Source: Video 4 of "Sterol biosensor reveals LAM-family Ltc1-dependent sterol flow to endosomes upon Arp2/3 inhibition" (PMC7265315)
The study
The authors express a genetically encoded sterol biosensor, D4H, in living Schizosaccharomyces pombe cells and use drugs, mutants and organelle markers to examine where sterol-rich membranes are and how sterols move between compartments.

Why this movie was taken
It is part of a comparison of D4H with a panel of organelle markers. The cells co-express mCherry-D4H (binds membranes with roughly 20 mol% sterol or more) and Sec72-GFP (a late Golgi/early endosome marker), and have been treated with CK-666, an inhibitor of the Arp2/3 complex, which assembles branched actin. The colours are not stated; presumably mCherry-D4H is magenta and Sec72-GFP is green. Spinning-disk confocal, one two-colour panel, a small cropped field. The printed clock (min:sec) runs from 00:00 to 01:04, about 1 s per frame; playback is sped up 10-fold. How long after CK-666 addition the clock starts is not stated for this movie. No scale bar is visible in the frames shown.

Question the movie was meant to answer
What is the spatial relation between the D4H and Sec72 signals in treated cells, and does it change over time?

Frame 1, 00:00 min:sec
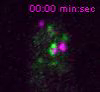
Fission yeast keep ergosterol-rich membrane mainly at the cell surface, and in untreated cells D4H is known to mark growing tips and division sites. Sterol reaches the surface by secretion and by lipid-transfer proteins that work without vesicles; endocytosis, driven by Arp2/3-built actin patches, carries membrane inward to early endosomes. Sec72, a Sec7-family Arf activator, marks the late Golgi/early endosome, where secretory and recycling traffic meet; in this yeast these compartments are scattered through the cytoplasm. CK-666 blocks branched actin assembly, so the movie asks whether sterol-rich membranes in treated cells belong to the Sec72 compartment.

At clock zero the visible D4H is in discrete bodies, with no labelled cell outline in this crop. In the study's companion movies, untreated cells keep D4H on the outline with only a rare internal dot, whereas CK-666 makes the outline fade as internal bodies accumulate over tens of minutes. These bodies therefore probably formed under the drug and hold enough sterol to bind the sensor. The brightest has little Sec72, and so does a fainter one farther away. A third lies against two bright Sec72 structures and overlaps one at its edge, while several dimmer Sec72 puncta have no evident D4H. The two markers thus seem to label mostly distinct but sometimes neighbouring compartments. The overlap could mean contact, shared membrane, or unresolved neighbours; whether the pair moves together should help decide.

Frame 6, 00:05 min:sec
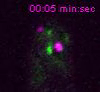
The sterol-rich bodies and the Sec72 compartments behave here as separate mobile organelles that meet briefly, which weakens the shared-membrane reading of the initial overlap. Within a second, the small D4H body that had overlapped the Sec72 pair lies apart from it, if it is the same body. It then fades and is gone by about three seconds, more likely because it left the focal plane than because it lost sterol.

At one second the Sec72 structures form an elongated patch that reaches the brightest D4H body, with both signals at the junction. The two part a second later, and by five seconds they lie side by side again without clear overlap. The large body stays strongly D4H-positive and gains no evident Sec72, so there is no sign of lasting fusion. A brief contact could still pass lipid unseen.

Movement continues in CK-666, so it probably relies on diffusion, cytoplasmic stirring or formin-built actin cables, which do not need Arp2/3.

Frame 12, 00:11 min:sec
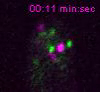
The large sterol-rich body now acts as a fairly stationary neighbour while Sec72 compartments move and reshape around it, with renewed contact but no lasting merger. The adjacent Sec72 structure tilts and shortens, shows both signals along its facing edge at eight seconds, then broadens until it abuts the D4H body at nine to ten seconds. By eleven seconds it is compact and separated again. The brief double signal could be contact, a small D4H-positive membrane passing by, or motion between the two exposures.

On the body's far side, a faint Sec72 patch sharpens into a bright punctum from about eight seconds. Late Golgi maturation recruits Sec7-family proteins, but a rise this fast more likely reflects a compartment entering focus. A small D4H body also emerges near the first Sec72 structure, brightest at ten seconds. If it is the one that vanished earlier, its return supports movement out of focus over sterol loss.

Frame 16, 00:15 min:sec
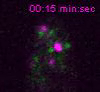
The large sterol-rich body again meets its Sec72 neighbour without merging, so repeated brief contact now looks like the usual relation between them. The Sec72 structure flattens at twelve seconds, then stretches so one end touches the D4H body at thirteen, with mixed signal only at the junction. A gap reopens at fourteen; by fifteen the structure is small, dim and close beside the body again, which keeps its strong D4H signal and gains no evident Sec72.

The Sec72 punctum on the far side loses about half its brightness within one second, then partly recovers. That supports movement through focus over maturation. The near structure also loses about half its signal in a single second, between thirteen and fourteen. So sudden a fall again suggests leaving focus, although without recovery yet, Sec72 leaving its membrane remains possible.

The small D4H body spreads out, and at thirteen seconds a bright spot appears farther away beside a faint remnant; one body remains afterward. One-second sampling cannot separate splitting from a second body entering focus, but this mobile sterol-rich membrane carries little Sec72, at most a faint trace at thirteen seconds.

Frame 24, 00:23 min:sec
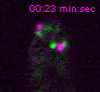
The large sterol-rich body keeps its Sec72 neighbour close without merging, so the two look like separate organelles that stay together, perhaps through a tether or crowding. The near Sec72 structure nearly disappears at sixteen seconds but is bright and compact by eighteen. That rebound favours movement through focus over the Sec72 loss I allowed for earlier. It then presses against the D4H body, draws back slightly and returns. The far-side Sec72 structure, faint and shifting until twenty seconds, abuts the body by twenty-two, leaving it flanked on both sides, with mixed signal only at that far edge.

The more distant D4H body gives the fullest overlap so far: at eighteen seconds its signal blends into a Sec72 patch, yet a second later the D4H lies to one side, and by twenty-three it is distinct beside two Sec72 structures. Stacking in depth or transient contact fits better than stable shared membrane, though brief lipid exchange remains possible. The small mobile D4H body drifts away from the large one and fades, probably out of focus.

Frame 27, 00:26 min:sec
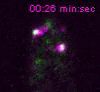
The large sterol-rich body now overlaps Sec72 for longer than in any earlier contact, while its near-side Sec72 neighbour leaves. That neighbour narrows and pulls back at twenty-four seconds, dims, and is almost gone by twenty-six, probably out of focus. The far-side Sec72 structure does the opposite: from twenty-four seconds it lies over the body's far edge, and by twenty-six that half is strongly positive for both markers while the rest remains mainly D4H.

The more distant D4H body changes similarly. Its Sec72 neighbour brightens with some D4H, and by twenty-six a compact spot carries both strongly, joined to D4H-only signal that trails toward another Sec72 patch.

My view of these as separate organelles that only touch is now less secure. Sec72 and sterol-rich domains could share one endosomal compartment, at least transiently; close stacking below the resolution limit would look the same. Whether the paired signals move together or separate should help decide.

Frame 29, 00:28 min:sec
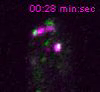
The two overlapping pairs now behave differently, which suggests that sterol-rich membranes do not all relate to the Sec72 compartment in the same way. The large D4H body shifts toward its near side between twenty-six and twenty-seven seconds and its Sec72 signal goes with it, still on the far edge at twenty-eight. The distant pair barely moves, so this is not whole-field drift. Moving together, after about four seconds of overlap, favours a tether or a shared compartment over chance stacking. The D4H-only side argues against complete mixing.

The distant pair instead comes apart: its double-positive spot dims at twenty-seven seconds and by twenty-eight is a small Sec72-rich end with some D4H, beside a nearly pure D4H body. That fits transient contact, or a sterol-rich domain separating from Sec72 membrane. Farther along, another D4H stretch lies against a brightening Sec72 patch without blending. A faint D4H spot nearby disappears, having either joined this stretch or left focus.

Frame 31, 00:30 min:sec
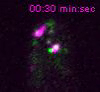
The large sterol-rich body keeps its Sec72 signal through about six seconds of overlap and further small shifts, which strengthens the case for a tether or a shared compartment. Sec72 stays on the far edge at twenty-nine seconds, and by thirty both markers fill most of the body, leaving a small D4H-only spot. Meanwhile a Sec72 structure appears beside the near side at twenty-nine, then brightens sharply and abuts the body at thirty, mixing only at the junction. It is probably entering focus, perhaps the neighbour that left earlier, so overlapping and merely touching Sec72 membranes now coexist on one body.

The distant D4H does the reverse. Its Sec72-rich end gains D4H at twenty-nine but is nearly lost by thirty, and the D4H stretch beside it draws in to form one elongated, almost Sec72-free body. Sterol-rich membranes may have joined here, or only come together below resolution. The dim Sec72 patch nearby was already present at twenty-nine, so it is probably not the lost end.

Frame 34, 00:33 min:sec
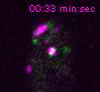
The large sterol-rich body has now carried Sec72 for about nine seconds while moving, so a tether or a shared endosomal compartment fits better than chance stacking. Its bright near-side Sec72 structure is almost gone by thirty-one seconds, when Sec72 on the body also shrinks to one edge and the body shifts into the neighbour's place. By thirty-two Sec72 fills most of the body again and is about a fifth to a quarter stronger than before the neighbour arrived. It then forms two touching lobes across the body at thirty-two and thirty-three, with a D4H-rich rim. The neighbour has therefore probably docked against the body or joined it. The shared dip at thirty-one suggests a brief shift in depth, and two lobes within one Sec72 compartment remain possible.

The distant body gains Sec72 at thirty-one, then shows a rounded double-positive lobe beside a smaller D4H-rich one, and by thirty-three is elongated and mostly D4H again. Those two lobes weaken my suggestion that its membranes had joined.

A D4H body without evident Sec72 brightens abruptly at the border of the hazy cytoplasmic signal, probably entering focus near the cell edge. Sterol-rich membranes thus still include some outside the Sec72 compartment.

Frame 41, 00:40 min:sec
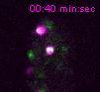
Both main sterol-rich bodies now carry Sec72, so at least some of this sterol probably sits in, or is tethered to, late Golgi/early endosome membrane. The large body has kept Sec72 for about sixteen seconds. Sec72 protrudes at one edge at thirty-four seconds and flanks the D4H on two sides at thirty-five; by thirty-six both markers fill a compact body, and a D4H-rich edge persists afterward. Another Sec72 membrane may have joined, but subdomains turning within one organelle would look similar.

The distant body rounds up by about thirty-eight seconds and repeatedly shows Sec72 on one side, weaker at forty. This corrects my reading of its earlier separation as simple transient contact: the association is recurrent. A neighbouring Sec72 patch stays unblended.

Not all membranes pair. A Sec72 punctum brightens near the D4H body at the cell edge, which fades, returns and dims without acquiring evident Sec72, probably by moving through focus.

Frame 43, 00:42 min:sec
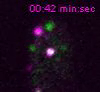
The two main sterol-rich bodies differ again: the large one retains Sec72 while the distant one loses most of it, so the association appears stable on one body and intermittent on the other. The large body has now carried Sec72 for about eighteen seconds, still with a D4H-rich rim, which keeps favouring a tether or a shared compartment with subdomains.

The distant body has Sec72 on one side through forty-one seconds, but by forty-two is almost purely D4H, dimmer, and slightly farther from its Sec72 neighbour. That neighbour brightens over the same two seconds. Direct transfer is unlikely, because the lost Sec72 was on the side facing away; a shift in depth could explain both changes, though Sec72 recruitment to the neighbour remains possible.

The Sec72 punctum near the cell edge moves away from the faint D4H body there, so that proximity did not become pairing. At the crop's limit, another spot shows both markers, but is only partly visible.

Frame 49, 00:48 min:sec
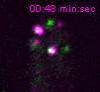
The large sterol-rich body has kept Sec72 for about 24 seconds, but the Sec72 membrane does not stay in one place on it. It caps one side at forty-three and forty-four seconds, bulges from an adjacent edge at forty-five, then again covers much of the body beside a D4H-rich part. A tethered Sec72 compartment rolling against the sterol-rich one would look like this, as would two domains turning within one organelle. In budding yeast, Sec7 compartments last a few minutes (PMC6703704), so a single Sec72 compartment could easily persist this long, and persistence alone cannot decide between them.

The distant body brightens and from about forty-five seconds regains weak Sec72 on its outer side, supporting recurrent association. Its bright Sec72 neighbour comes close, then shrinks back without blending or gaining evident D4H.

Near the cell edge, the Sec72 punctum flickers and fades; at forty-eight a small D4H body appears against a thin Sec72 remnant. The crop-limit spot proves to be D4H beside Sec72, rather than fully mixed as I implied, before it largely leaves view.

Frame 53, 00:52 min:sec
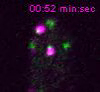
The Sec72 membrane on the large sterol-rich body now separates into two parts, favouring attached neighbours or distinct domains over one uniformly mixed membrane. The body, paired for about 28 seconds, still mixes both markers through fifty seconds, but by fifty-one Sec72 sits at two opposite edges with D4H-rich membrane between them. By fifty-two one part is a small cap protruding beyond the body, while the other remains on the opposite side and total Sec72 on the body is falling. Sec72 membrane may be preparing to leave, or the pair may simply have turned into a side view. In budding yeast an endocytic sorting region lies beside the Sec7 region as a separate part of the trans-Golgi network (PMC10361720), so close but unmixed domains would not be unusual.

The distant body gains a strong double-positive end from forty-nine seconds, which shrinks by fifty-two. This end faces away from the neighbouring Sec72 structure, so that structure is not its obvious source. The Sec72 sides of the two bodies point in different directions, arguing against a fixed channel offset.

A faint D4H spot meets that Sec72 neighbour at fifty seconds, then fades without the neighbour gaining lasting D4H. The Sec72 punctum on the large body's other side brightens without D4H, so pairing remains selective.

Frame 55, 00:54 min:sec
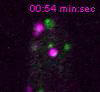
One part of the Sec72 membrane on the large sterol-rich body now detaches while the other fades, favouring a separable neighbour or a domain budding away over one permanently shared compartment. The cap is still attached at fifty-three seconds but carries some D4H. By fifty-four the D4H body has shifted away while the cap stays almost in place, leaving a small, weakly double-positive spot beyond a narrow gap. The second Sec72 part, on the body's opposite side, is still present but weak. The close pairing is thus ending after about 29 seconds. Sterol-containing membrane could leave with the cap, but blur from the bright body could also add D4H signal there.

The distant body keeps its double-positive end at fifty-three seconds, then loses the Sec72 within a second while a dim D4H lobe remains on that side. Its D4H also dims, so a depth shift is likely; Sec72 departure is possible. Its Sec72 neighbour brightens and presses close, still unblended.

On the large body's other side from the persistent Sec72-only punctum, a small Sec72 punctum overlaps a D4H spot that brightens at fifty-three seconds; both weaken by fifty-four. This is another brief meeting or unresolved overlap, probably passing through focus.

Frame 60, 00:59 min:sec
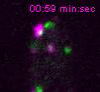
The two main sterol-rich bodies switch behaviour, so Sec72 association is reversible on both rather than fixed on one, as I had suggested. The large body stays strongly D4H-positive and nearly free of Sec72 through fifty-seven seconds. The cap lingers beyond a gap and dims, so it separated without moving far. At fifty-eight the body's D4H drops abruptly beside the faint cap, and by fifty-nine one weak double-positive spot remains. Loss of focus is more likely than sterol extraction this fast; bleaching is unlikely because the distant body brightens meanwhile. The remaining spot could be the body, the cap, or both unresolved.

The distant body regains D4H at fifty-six seconds with some Sec72, which by fifty-nine is a bright double-positive domain on one side. Its Sec72 neighbour touches it at fifty-six and stays close but unblended, on a different side from this domain. Selective attachment or a recurring subdomain therefore still fits better than general mixing.

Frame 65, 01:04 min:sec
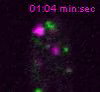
Both main sterol-rich bodies end the movie largely without Sec72, so their close pairings look reversible, as expected for neighbouring organelles or separable domains rather than one stable compartment. The large body's D4H returns within a second at 01:00 with a small double-positive cap, supporting loss of focus over sterol extraction at fifty-eight seconds. By 01:02 the cap is a faint spot at its edge, and at 01:04 a similar spot lies beyond a gap. The body dims again near a Sec72 punctum on its other side, without blending.

The distant body's double-positive domain thins at 01:00 and stretches outward at 01:01. A weak Sec72 spot then lies between it and its Sec72 neighbour, consistent with membrane leaving, though rotation or depth could explain this. A second Sec72 structure brightens beside it, then nearly vanishes without mixing.

Overall, Sec72 overlapped less than a tenth of the bright D4H signal before twenty-four seconds, about half of it from twenty-four to fifty-three, and about a tenth from 01:00. Pairing was thus substantial but temporary in this plane. The study's companion movies tie such D4H bodies to CK-666, but without untreated Sec72 cells the drug's effect on the pairing cannot be judged.

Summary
Fission yeast move sterol between the cell surface and internal membranes by vesicle traffic and lipid-transfer proteins. Arp2/3 inhibition by CK-666 blocks the actin patches that drive endocytosis. Throughout this movie, D4H labels discrete bodies, so some internal membranes probably hold enough sterol to bind the sensor. The study's companion movies show D4H on the outline of untreated cells, its gradual replacement by internal bodies in CK-666, and recovery of the outline after wash-out. The bodies here are therefore probably a reversible product of the treatment. Because they form while patch-driven endocytosis should be blocked, sterol may reach them by a route that does not use vesicles; this movie does not test that. From 00:00 to about 00:23, the bodies and the Sec72 late Golgi/early endosome compartments behave mostly as separate neighbours that touch for a second or two. From about 00:24 the large body carries Sec72 and moves with it until about 00:53, which suggests a tether or distinct domains of one compartment. A second Sec72 structure probably docks against it at about 00:30–00:32. At 00:51 Sec72 splits to opposite edges; one part separates as a cap at 00:54 and the other fades. The distant body gains and loses Sec72 repeatedly, most clearly at 00:26, 00:36–00:40, 00:49–00:53 and 00:59. By 01:04 both bodies again show mainly D4H. Other Sec72 structures stay unpaired. Movement persists in CK-666, so it does not obviously depend on branched actin. Several abrupt appearances and losses probably reflect movement through focus.

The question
The movie answers this partly. D4H and Sec72 mark separable compartments or domains that are often adjacent and, for part of the time, extensively overlapping. Sec72 covers less than a tenth of the bright D4H signal before 00:24, about half from 00:24 to 00:53, and about a tenth from 01:00. At 00:00 and 00:23, Sec72 structures lie beside the large D4H body with mixing only at edges; at 00:33 and 00:48 both markers fill much of that body; at 01:04 it is D4H-rich, with Sec72 puncta separate. The overlap therefore rises and falls, with no lasting trend toward colocalization. Resolution, a single focal plane and possible delay between exposures leave shared membrane, contact and stacking unresolved. The companion movies link internal D4H bodies to CK-666, but without untreated cells carrying Sec72 they cannot show whether the drug changes the pairing.

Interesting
1. Sec72 stays paired with the large D4H body for about 29 seconds, then part detaches and part fades. This could be one or two tethered neighbours, or a Sec72 domain leaving a sterol-rich endosome. In budding yeast an endocytic sorting region lies beside the Sec7 region as a separate part of the trans-Golgi network (PMC10361720), so adjacent domains are plausible. I am fairly sure of the pairing, but not of its cause. Fast volumetric super-resolution imaging or correlative electron microscopy could distinguish these.

2. Pairing looks selective: the distant body's bright Sec72 neighbour touches it repeatedly without blending, while Sec72 appears on another side. Sec72 compartments may differ in maturation stage or tethers. Confidence is low to moderate, given the few structures seen. Adding early-Golgi and recycling markers, and comparing contact times with randomized tracks, would test this.

3. D4H bodies and Sec72 structures keep moving in CK-666. Formin-built cables, microtubules or diffusion could drive this. I am confident that they move, but not about the mechanism. Tracking in three dimensions after formin loss, latrunculin or microtubule depolymerization would test it.

